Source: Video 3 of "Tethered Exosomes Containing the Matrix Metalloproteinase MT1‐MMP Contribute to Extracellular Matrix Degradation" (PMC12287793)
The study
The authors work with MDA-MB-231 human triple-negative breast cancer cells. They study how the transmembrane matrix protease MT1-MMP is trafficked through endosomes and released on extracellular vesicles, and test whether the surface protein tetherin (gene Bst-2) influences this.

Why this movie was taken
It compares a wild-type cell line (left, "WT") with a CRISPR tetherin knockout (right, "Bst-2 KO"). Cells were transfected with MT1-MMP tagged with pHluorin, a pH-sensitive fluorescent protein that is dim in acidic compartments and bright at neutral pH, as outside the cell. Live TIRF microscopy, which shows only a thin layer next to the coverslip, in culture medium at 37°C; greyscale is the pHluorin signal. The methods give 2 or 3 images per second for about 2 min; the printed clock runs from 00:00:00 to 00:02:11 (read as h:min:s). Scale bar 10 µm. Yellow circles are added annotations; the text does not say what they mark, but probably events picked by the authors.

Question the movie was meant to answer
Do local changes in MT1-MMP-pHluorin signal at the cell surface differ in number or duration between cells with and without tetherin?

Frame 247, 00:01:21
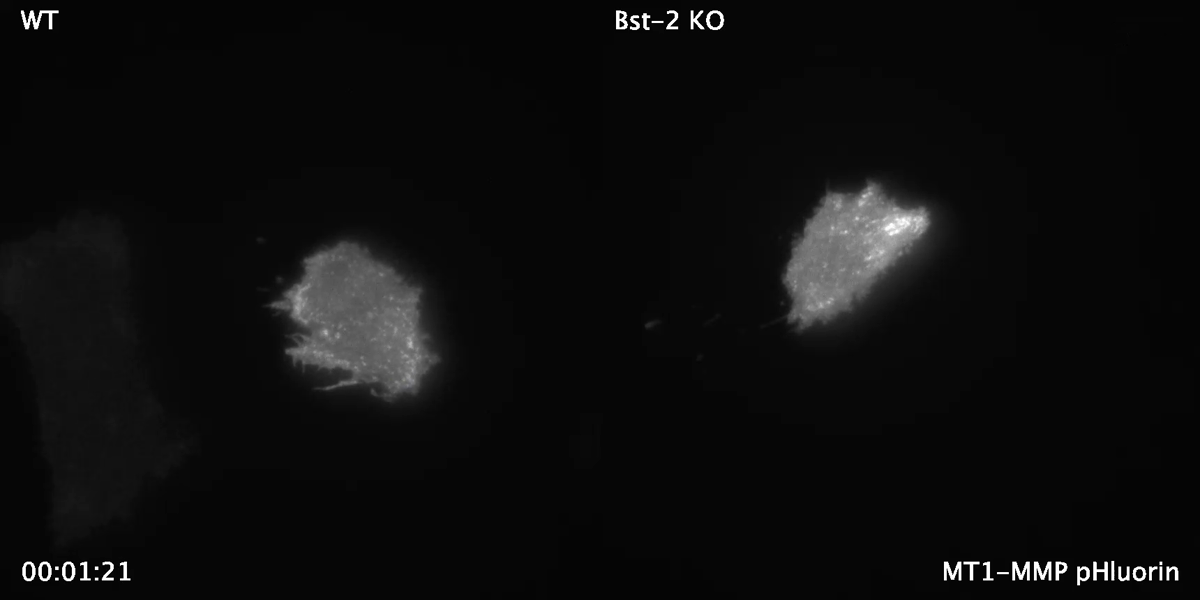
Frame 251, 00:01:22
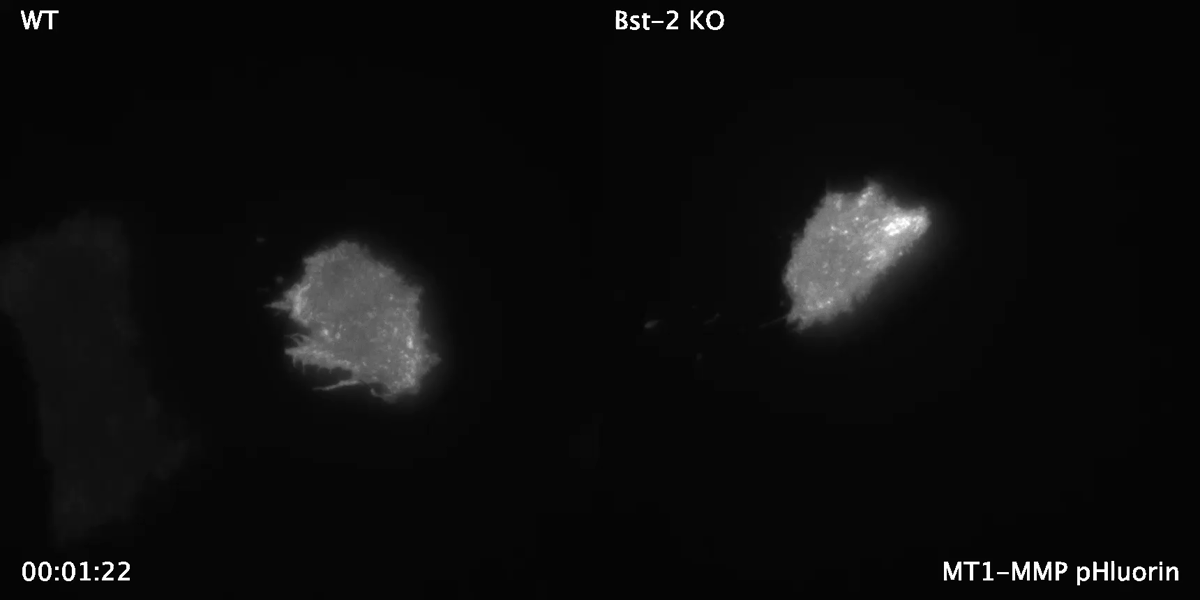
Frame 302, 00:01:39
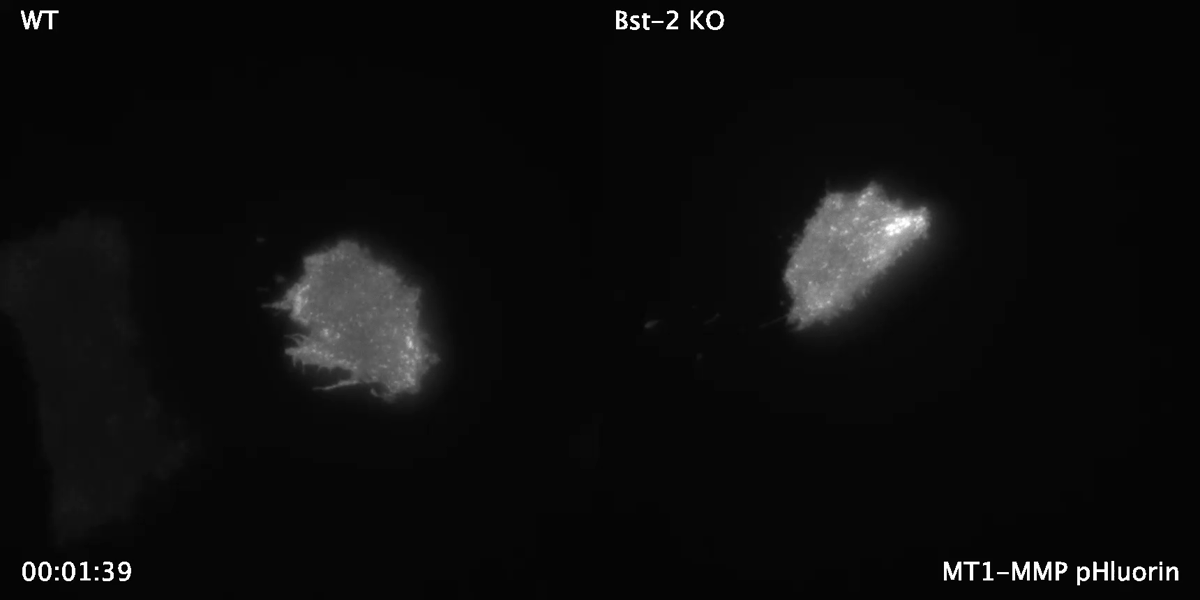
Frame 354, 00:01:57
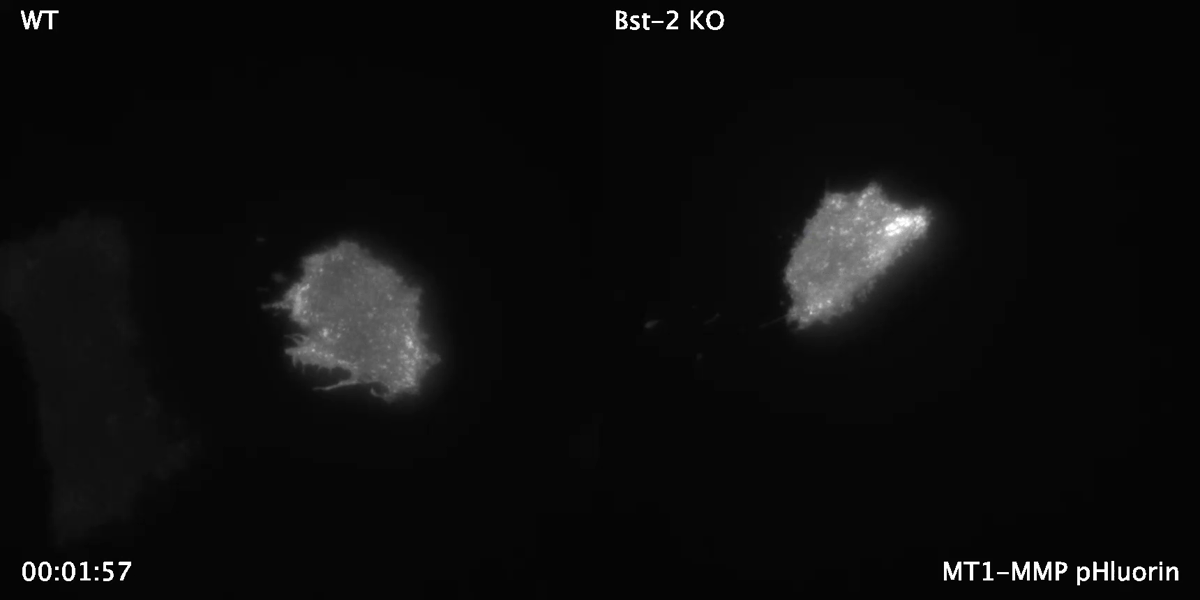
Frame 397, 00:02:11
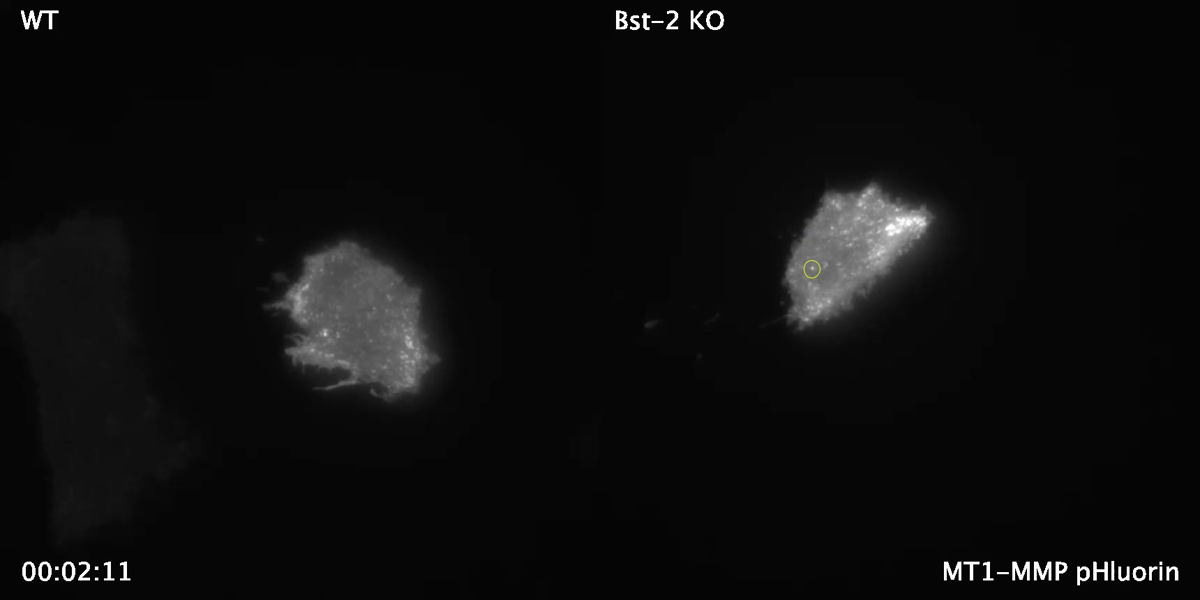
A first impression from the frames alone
Plateau and abrupt loss at the marked knockout site, unlike the smooth fades of nearby puncta. In the full-rate notes, the marked punctum appears between successive images at 1:48, holds constant brightness for under three seconds and drops within about a second. Just before it, at 1:45 in the same cell, an unmarked punctum fades smoothly with a half-time of about three seconds. Membrane protein diffusing from a fusion site should decay smoothly. A square pulse suggests a transient pore that closes and re-acidifies, a group of vesicles leaving together, or a near-neutral endosome visiting the TIRF layer. Two kinetic classes in one cell would matter because a single 'duration' measure mixes different processes. The time courses are seen; the mechanisms are inferred.

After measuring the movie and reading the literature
One spot switches off instead of fading
In a breast cancer cell lacking tetherin, one circled spot of surface protease appears in one image, stays equally bright for under three seconds and goes out almost at once; other spots range from this to slow fades, and the movie cannot tell vesicle release from a vesicle simply coming and going.

Cause cannot be tested here: there is no acid-insensitive tag, no pH step, no CD63 co-label and no raw data. What can be checked is the shape.

One of the three circled sites behaves as the first reader wrote. The spot is absent in frame 327, present in 328, flat at 31-33 units for eight frames (about 2.7 s), then loses about two thirds of its signal within two frames and leaves a faint remnant. The circle turns on before the spot and off after the drop. The spot is not saturated, the cell's brightness is steady, nothing brightens nearby and its width stays constant. None of 149 artificial fading spots took this shape after compression at either of two settings. The other two circled sites do not repeat it: one holds lasting dim puncta, the other is still bright when the movie ends.

The comparison fades are real and last several seconds, but they are not ideal. All three are fitted slightly better by a sigmoid than by an exponential, one begins at an encoder refresh and one does not widen.

Are there two kinetic classes? Undecided. Within the knockout cell (49 events) or wild type (17) a single broad distribution is not rejected; pooled, it is (p = 0.016), and a two-component fit is favoured. Coarse sampling and spot selection could produce that hint.

Square-like events are not a tetherin effect in these two cells: 8 of 66 in knockout and 2 of 18 in wild type. Video 1 has them with VAMP2 (4 of 18), rarely with MT1-MMP (1 of 29); CD63, the exosome marker, shows 1 of 40 over four panels and none of 9 in knockout. That speaks against exosomes leaving as a group. Played backwards, the knockout movie gives 12 of 46, so the shape has no preferred time direction. This suits carriers entering and leaving the lit layer, my leading inference at about 45%. The reversal test is weak, because slow falls are not significantly asymmetric either. Sudden spreading into the membrane should have lit the surrounding ring, which instead dimmed, but the ring's baseline drifts. Pore closure seems too fast here judged by neurons.

The paper reports only hand-scored number and duration and shows no traces in Figs. 1, 4, S1, S2 or S3. The nearest work opened, PMC4217495, already describes mixed kinetics and plateau-then-drop for another pHluorin cargo. What remains is one clean example that a 'duration' can end by a drop rather than a fade.

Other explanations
1) Externalised vesicle(s) detaching as a unit, about 20%. For: sudden loss without widening. Against: the exosome marker CD63 shows box loss in 1 of 40 events over four panels, 0 of 9 in KO; VAMP2, a membrane-deposited cargo, shows 4 of 18 (p = 0.03, one cell or field per panel, exploratory).
2) Pore closure with re-acidification, about 12%. For: plateau, no spread, remnant. Against: 66% loss in about 0.7 s; in PMC4217495 control events decayed slowly (>3 s) and plateau-then-fast-drop appeared when acidification was blocked.
3) Retained cargo then sudden collapse into the membrane, about 16%. For: that same shape. Against: for diffusion of 0.05-0.2 um2/s the 2.5-5 px annulus should gain 31-47% of the label in one frame; it fell by about 103 units. This is weak: the annulus baseline itself drifts by 100-200 units, it stays about 100 above its pre-event level, and faster diffusion would escape.
4) Export artefact, about 4%: controls above.
5) Endocytosis or bleaching, about 3%: not tested.

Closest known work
Nearest: PMC4217495 (opened). pHluorin-tagged receptors in neurons show transient and persistent exocytosis; with bafilomycin a plateau then fast decay. Same: plateau-drop shape and mixed kinetics of a pHluorin membrane cargo. Differs: neurons, TfR, tested by drug and red tag. Left as new: only one such trace for MT1-MMP in a tetherin-knockout cancer cell, without mechanism.
PMC5839777 (opened): CD63-pHluorin durations differ from VAMP2/NPY; fusion with neutral vesicles cannot be excluded; tetherin knockout did not alter CD63 duration in HeLa.
PMC6599030 (opened): MT1-MMP-pHluorin dots that appear and disappear within a few frames, counted; passages read give no decay classes.
PMC5525284 (opened): model of release plus lateral diffusion for TfR and Langerin.
PMC6705249: not available. PMC10858897: opened, no pHluorin or TIRF match.

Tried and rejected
- My earlier statement that slow fades are less time-symmetric than box events is withdrawn (p = 0.67).
- My earlier statement that two classes are refuted is narrowed to unresolved.
- First trace at (810,248) caught the circle; re-measured.
- Automated traces of the WT site and some other-movie circled sites (e.g. Video 2 Cas9) gave square pulses locked to the circle; not used.
- A looser catalogue held crowded and drifting spots; replaced by a check. Even there the hits at frames 65, 92 and 379 lie in crowded texture; the cleanest unmarked one is frame 152 at (818,229).
- CRF 33 failed in the re-encoding test; only CRF 23 and 28 used.
- The 5-8 px ring is dominated by the circle; not used.

